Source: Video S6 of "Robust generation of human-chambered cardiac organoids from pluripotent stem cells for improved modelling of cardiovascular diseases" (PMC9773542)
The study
The authors grow three-dimensional chambered cardiac organoids from human embryonic stem cells (H7 line), examine their cell types, and test whether they can be used to model heart disease. For the disease model, day-28 organoids are treated with endothelin-1 (EDN1), a vasoconstrictor peptide, at 50 or 100 ng/ml and followed for three weeks alongside untreated controls.

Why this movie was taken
It is the representative fluorescence recording for the 100 ng/ml EDN1 group at week 3; companion movies show the untreated control and 50 ng/ml. According to the text, the organoids carry the calcium reporter GCaMP6s (green, brighter when calcium rises), and spontaneous signals were recorded without stated pacing on a fluorescence microscope with an sCMOS camera. Single panel, with live organoids in medium. The text says recordings lasted 1 min; the frame interval and playback speed of this file are not stated, and no clock is printed. Scale bar 200 µm.

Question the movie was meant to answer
Does the calcium signal in the treated organoids change over time, and if so, with what timing, regularity and spatial pattern?

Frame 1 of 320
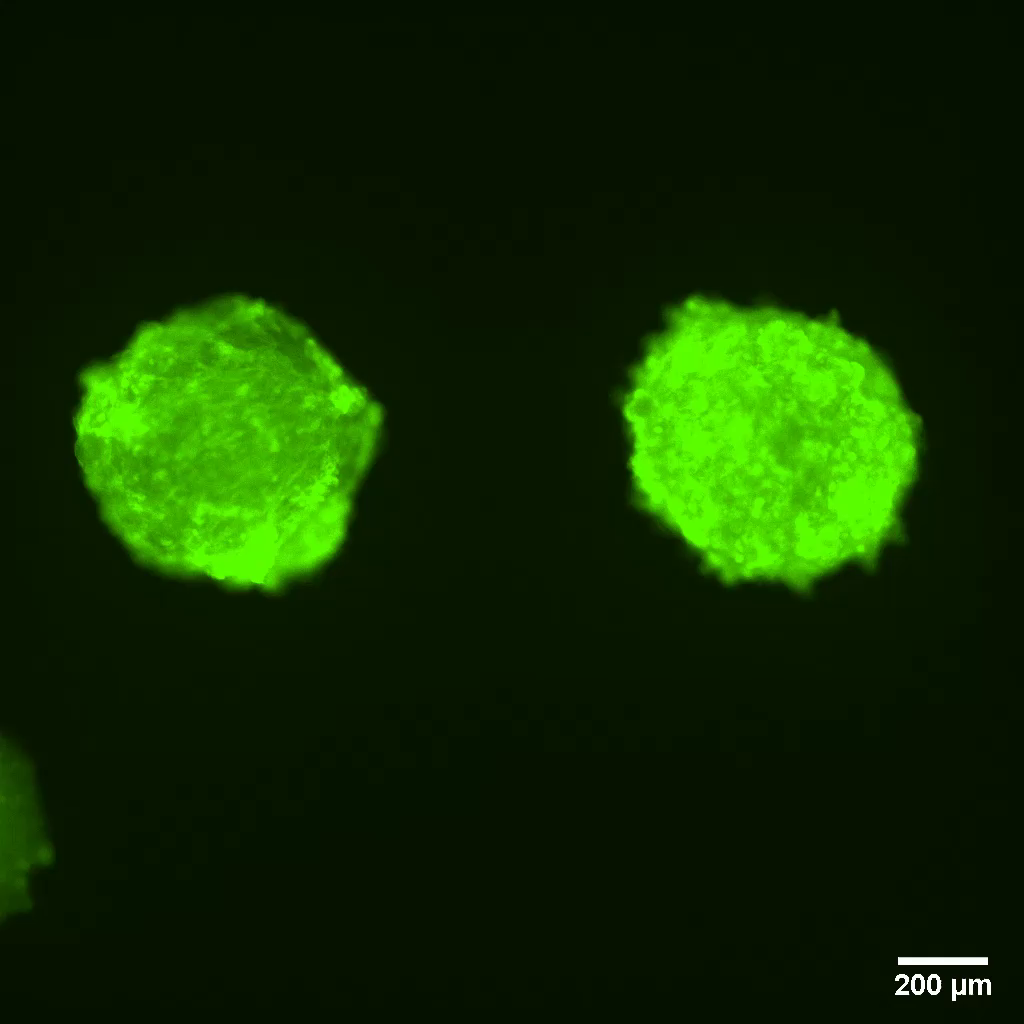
Two cardiac organoids, each about 650 µm across, lie whole in the field, with the edge of a third beside them. Each is a ball of stem-cell-derived heart tissue in which cardiomyocytes, coupled by gap junctions, normally fire together. In such tissue, a pacemaker-like cell depolarises, L-type channels admit calcium, ryanodine receptors release more from the sarcoplasmic reticulum, and the cells contract; SERCA and the sodium-calcium exchanger then clear the calcium. GCaMP6s reports that rise and fall, though its slow decay stretches each transient. Three weeks of EDN1, acting through Gq-coupled receptors and IP3, is known to drive hypertrophic growth and alter calcium handling; the recording asks whether these organoids still cycle calcium spontaneously, regularly and as a unit.

GCaMP6s is already bright throughout the right organoid, whose rough surface bristles with small cell clusters. The left one is dimmer over its centre, where fine strands suggest elongated cells, and brightest in patches at its margin. The right organoid may be caught nearer a calcium peak, but reporter expression, tissue thickness or resting calcium could equally explain the difference, and its brightest areas look near saturation. One frame cannot separate these; only change over time will show whether either is beating.

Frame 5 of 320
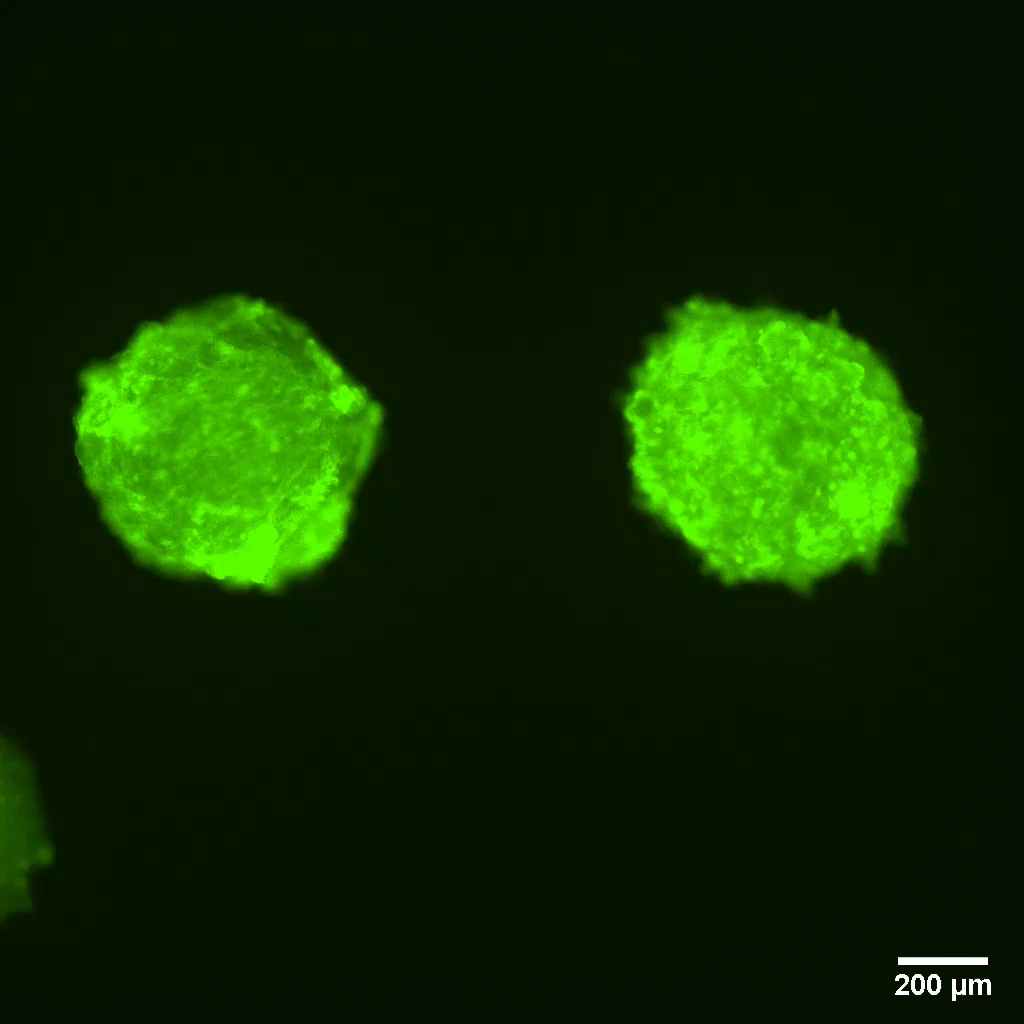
The right organoid is clearing calcium from its cytosol: GCaMP6s peaks at frame 2 and then falls step by step across its whole face, so the first frame did catch it high on a transient, as suspected. Probably SERCA is pumping calcium back into the sarcoplasmic reticulum while the sodium-calcium exchanger expels the rest, with the reporter's slow release of calcium stretching the decline. The drop is shared by centre and rim, with no dark front crossing the tissue, which fits cardiomyocytes that fired nearly together through gap junctions. Near-saturation could hide the start of the fall and small regional delays.

The left organoid does something different over the same frames: its GCaMP6s dips at frame 2, rises by about 3% at frame 3 and is down again by frame 5. That is too small to notice by eye but is shared by most of its tissue, so it is probably a shallow, quick calcium transient. The two tissues are not in step, as expected of separate organoids with their own pacemaking cells, and lamp drift or bleaching cannot explain the right organoid's fall. The right organoid's outline hardly moves, so relaxation, if it is occurring, is too small to see here.

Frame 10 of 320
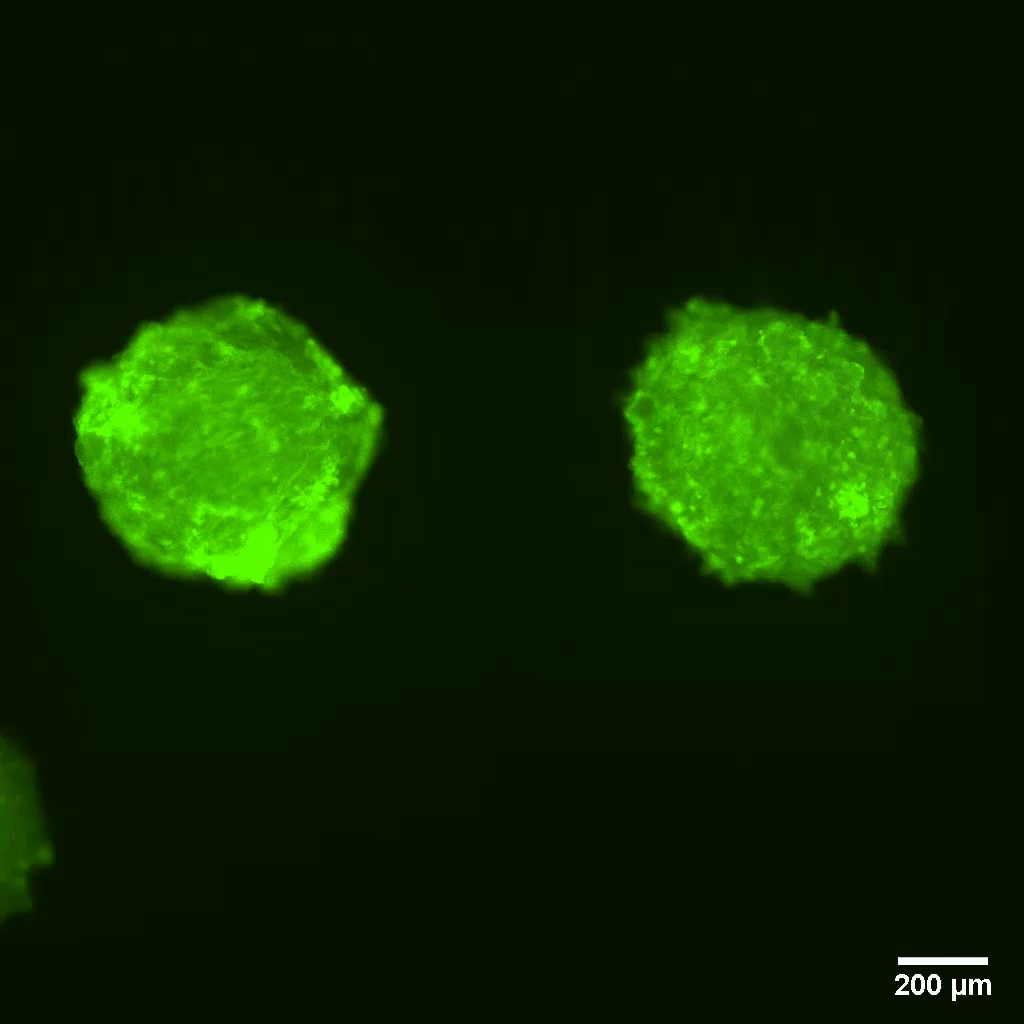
The right organoid is still clearing calcium and has not yet reached a resting level. GCaMP6s keeps falling across the whole face by almost equal steps, with only a slight shortening toward frame 10. A decline this straight differs from the tapering fall expected as cytosolic calcium drops and SERCA and the sodium-calcium exchanger have less to move, so the reporter's slow unbinding, or its saturation early in the fall, probably shapes it. If the 320 frames span the stated minute, the decay has already lasted about 1.5 s since its peak, long for a heartbeat but not interpretable as an EDN1 effect without the control.

With much of the transient gone, separate cells and small clusters stand out, and one cluster near the margin stays bright. It probably holds more reporter, thicker tissue or higher resting calcium, rather than firing on its own, since it dims along with its neighbours.

The left organoid completes a second shallow cycle, brightest at frames 7-8 and dimmest at frame 10. It is therefore probably beating, at an interval of four to five frames, while the right organoid is still in one decay.

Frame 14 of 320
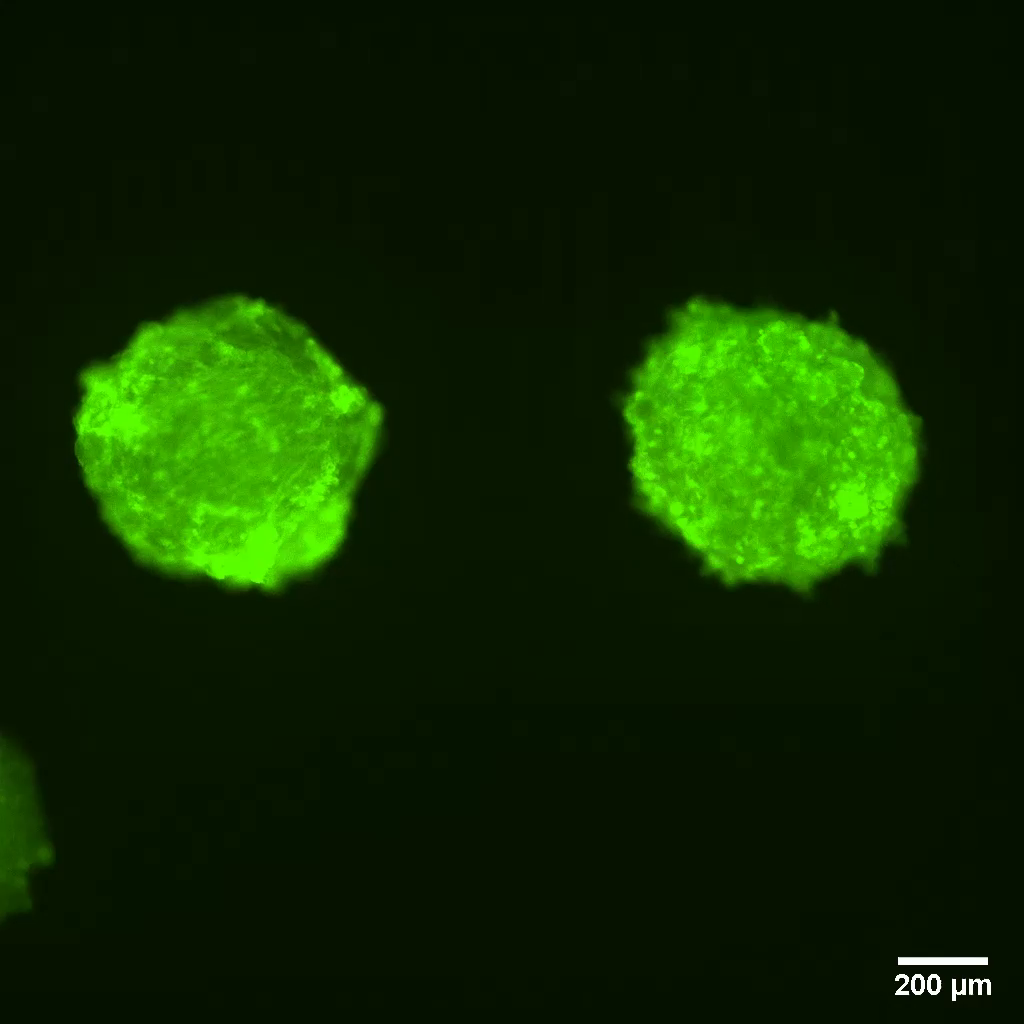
The right organoid has fired again: it is still clearing calcium down to frame 12, then GCaMP6s begins to rise in frame 13 and leaps across the whole face in frame 14, by which time about half the rise is done. There is no pause at the floor, so the new beat arrives before clearance has visibly finished. This makes it spontaneously active, since no pacing is described. Probably a pacemaker-like focus reached threshold, and the action potential spread through gap junctions, opening L-type channels and triggering ryanodine-receptor release almost everywhere at once. Centre and margin start in the same frame, so any wavefront crossed faster than the sampling can resolve and its origin cannot be placed.

The first leap is about three times steeper than the steepest part of the decline, as expected when release is regenerative but clearance depends on pumps and exchangers. If 320 frames span a minute, the beats lie at least 2.2 s apart, under about 27 per minute. The bright marginal cluster rises with its neighbours, supporting shared firing. The outline shows no clear contraction.

The left organoid is at its own small peak at frame 12 and falling as the right one fires, so this beat is the right organoid's own.

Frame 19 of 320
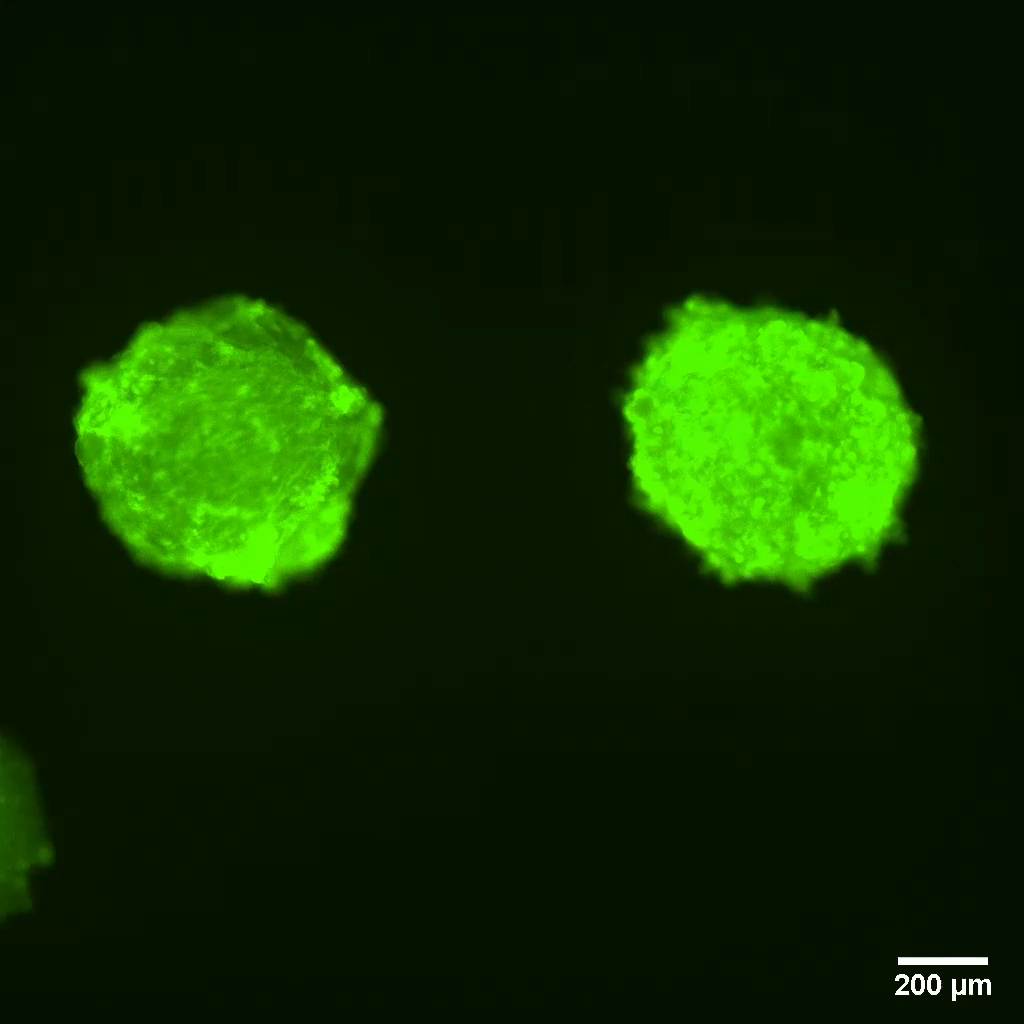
The right organoid is still loading its cytosol with calcium, and it reaches the top of the transient at frame 19. GCaMP6s climbs in shrinking steps after the leap at frame 14, then levels off, so the transient has an abrupt onset followed by a slower climb. If the recording spans a minute, trough to peak takes seven frames, roughly 1.3 s, too slow to be gap-junction spread alone. Probably continued calcium entry and store release during a long action potential, inward diffusion in immature cells with few T-tubules, and the reporter's slow binding all contribute. Added IP3-driven release under EDN1 is possible but untested here; an IP3-releasable store does contribute to transients in human stem-cell-derived cardiomyocytes (PMC3069979).

Centre and margin climb together with no travelling front, so the cells still act as a unit. The brightest clusters look saturated, so the plateau may be partly clipped. A central patch stays dimmer, perhaps holding fewer reporter-bearing cardiomyocytes. The left organoid fits a whole shallow beat of its own, peaking near frame 17, inside this one upstroke.

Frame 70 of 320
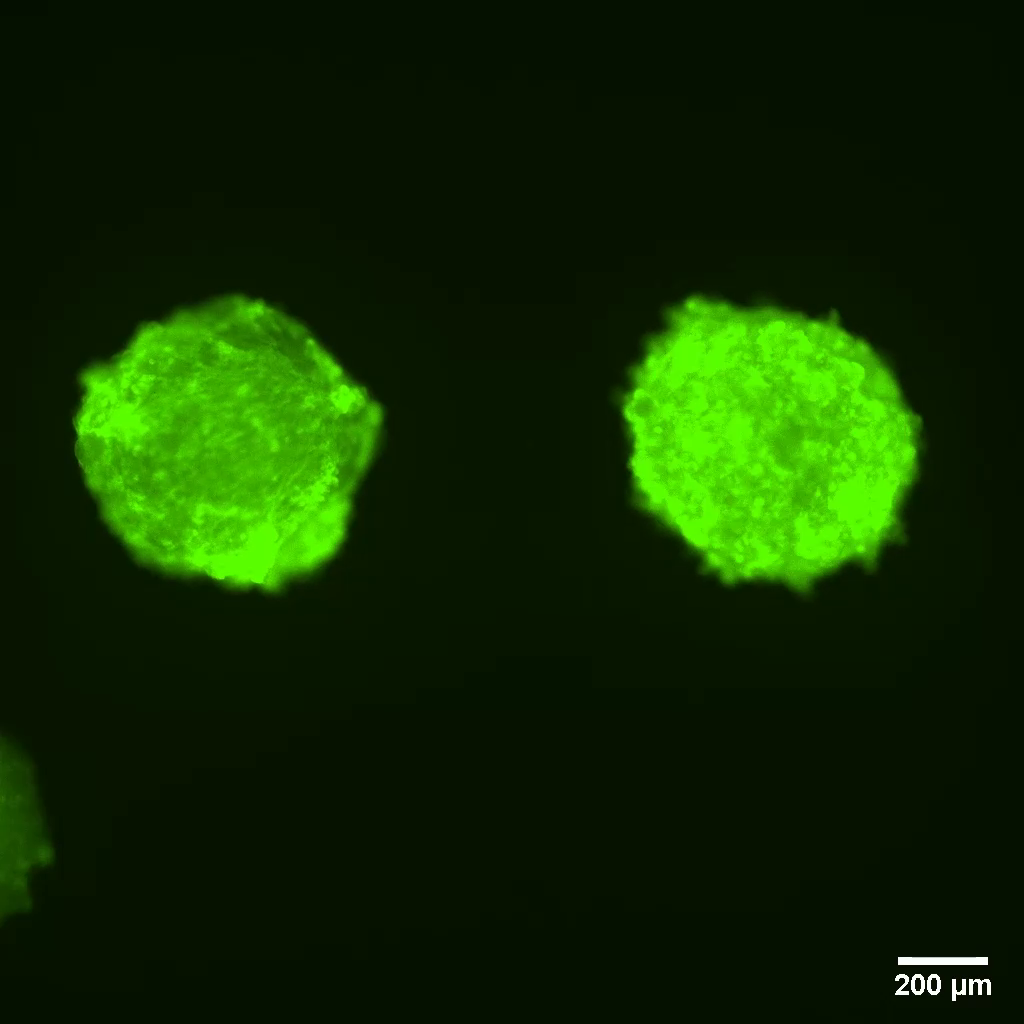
The right organoid is still beating as a coordinated unit, and its calcium cycle can now be timed. GCaMP6s peaks at frames 36 and 54, falls across the whole face to a floor at frame 65, and climbs again from frame 66 toward the next peak just after frame 70, a cycle of about 17.6 frames. If the recording spans a minute, that is about 3.3 s per beat, or 18 per minute. Upstrokes follow one another without a missed or extra beat since frame 13, suggesting a steady pacemaker.

The peaks closely match frame 19, so reloading of the sarcoplasmic reticulum probably keeps pace with release, though saturation could hide small changes in amplitude. Clearance takes 11 frames or so, about 60% of the cycle, and the next upstroke cuts it off with no rest at the floor. The lowest GCaMP6s value here may therefore lie above the true resting level.

The left organoid keeps its own faster rhythm, with 11 shallow beats between frames 20 and 70, one every 4.6 frames. Its GCaMP6s swings only about 3% around a high level. Calcium may not be cleared, or the slow reporter may not relax, between such closely spaced beats; alternatively, only some of its cells may be reporting transients.

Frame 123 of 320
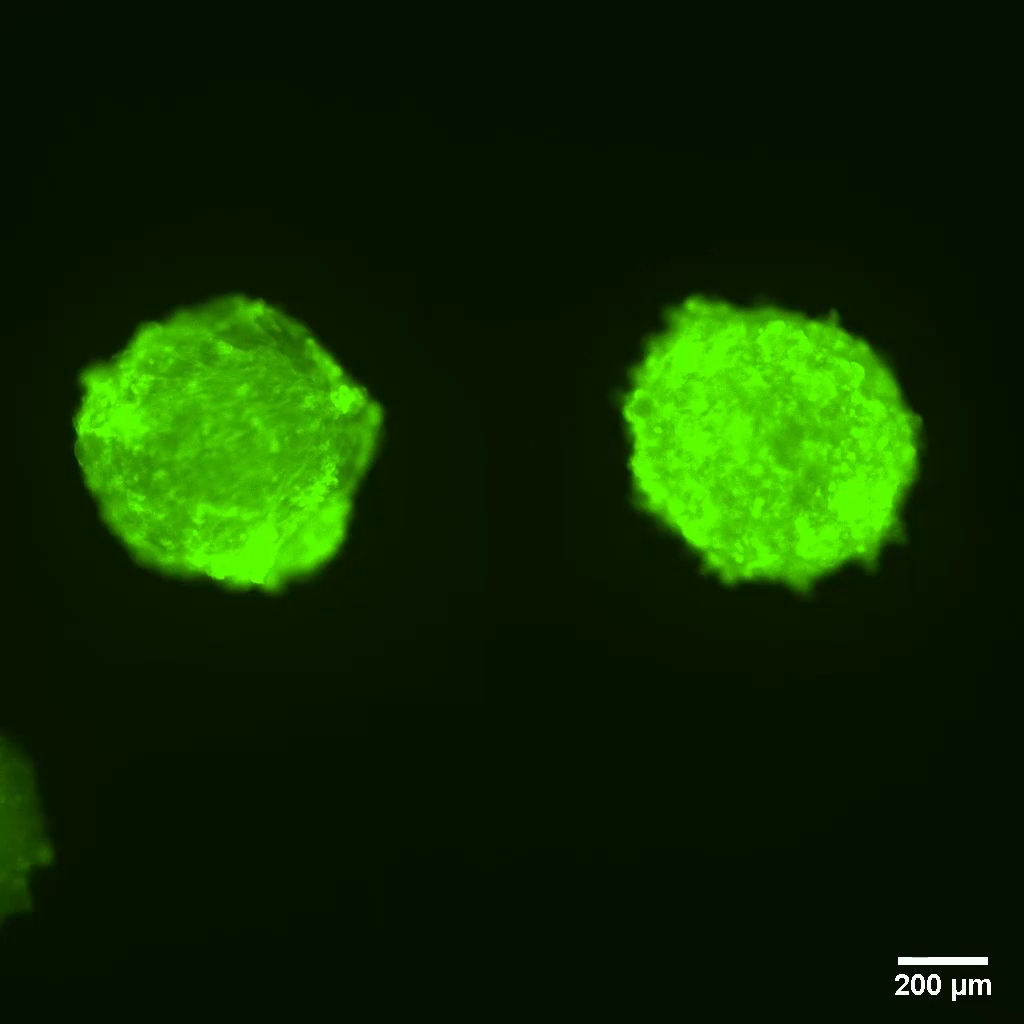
The right organoid is still driven by one steady pacemaker, and its cells still cycle calcium together. GCaMP6s peaks near frames 71, 89 and 106-107, declines to a floor at frame 118 and is climbing steeply from frame 119, nearly to its peak by 123. These peaks continue the cycle of about 17.6 frames from the one at frame 54, with no beat missed, so the rate seems unchanged. Such rhythm normally comes from HCN current and sodium-calcium exchange slowly depolarising pacemaker-like cells; neither is measured here.

Clearance proceeds without a secondary rise in any of these cycles, giving no sign of early store release or an extra beat. Peak and floor resemble earlier ones, suggesting balanced release and reuptake within saturation limits. The same small clusters stay bright at the floor, supporting fixed differences in reporter or thickness over wandering calcium events.

The left organoid fires 12 more shallow beats over this stretch, about one every 4.6 frames. If the file spans a minute, that is close to 70 per minute, nearly four times the right organoid's rate, with most of its tissue rising and falling together. Whether EDN1 contributes to this difference needs the control.

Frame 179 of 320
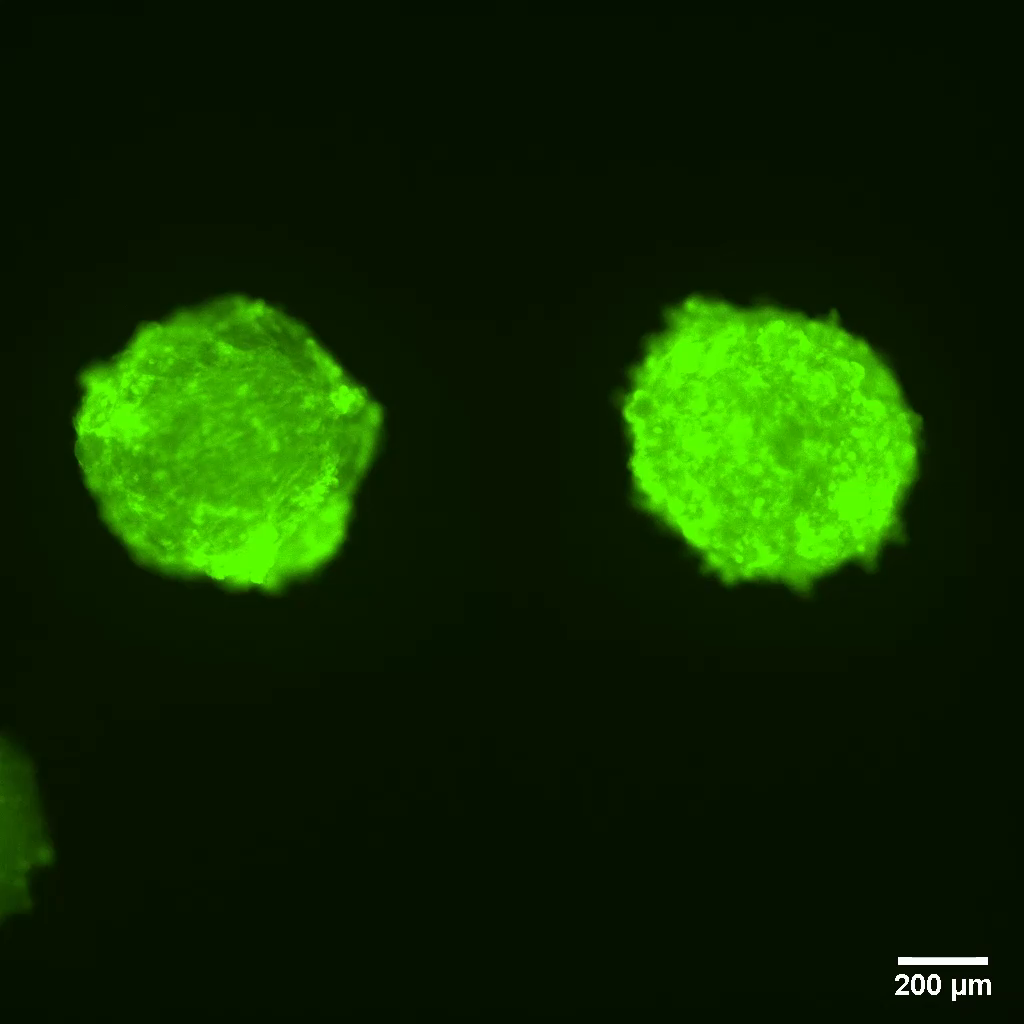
The right organoid keeps the same rhythm and tissue-wide coordination. GCaMP6s falls from a high level at frame 161 to a floor at 171, climbs to a peak at 177 and has just begun to decline. Peaks at frames 124, 142, 160 and 177 follow the one near 106 at about 17.7 frames each, and almost the same spacing reaches back to frame 19. The pacemaker therefore shows little drift, at roughly 18 beats per minute if the recording spans a minute.

Odd and even beats reach the same height, even in the unsaturated parts of the tissue. This argues against calcium alternans, in which large and small releases alternate when store refilling falls behind. Centre and margin again rise and fall together, as expected from intact gap-junction coupling.

The left organoid adds 12 shallow beats, now about one every 4.65 frames. Its beats fall at changing points of the right organoid's cycle, so neither tissue is triggering the other.

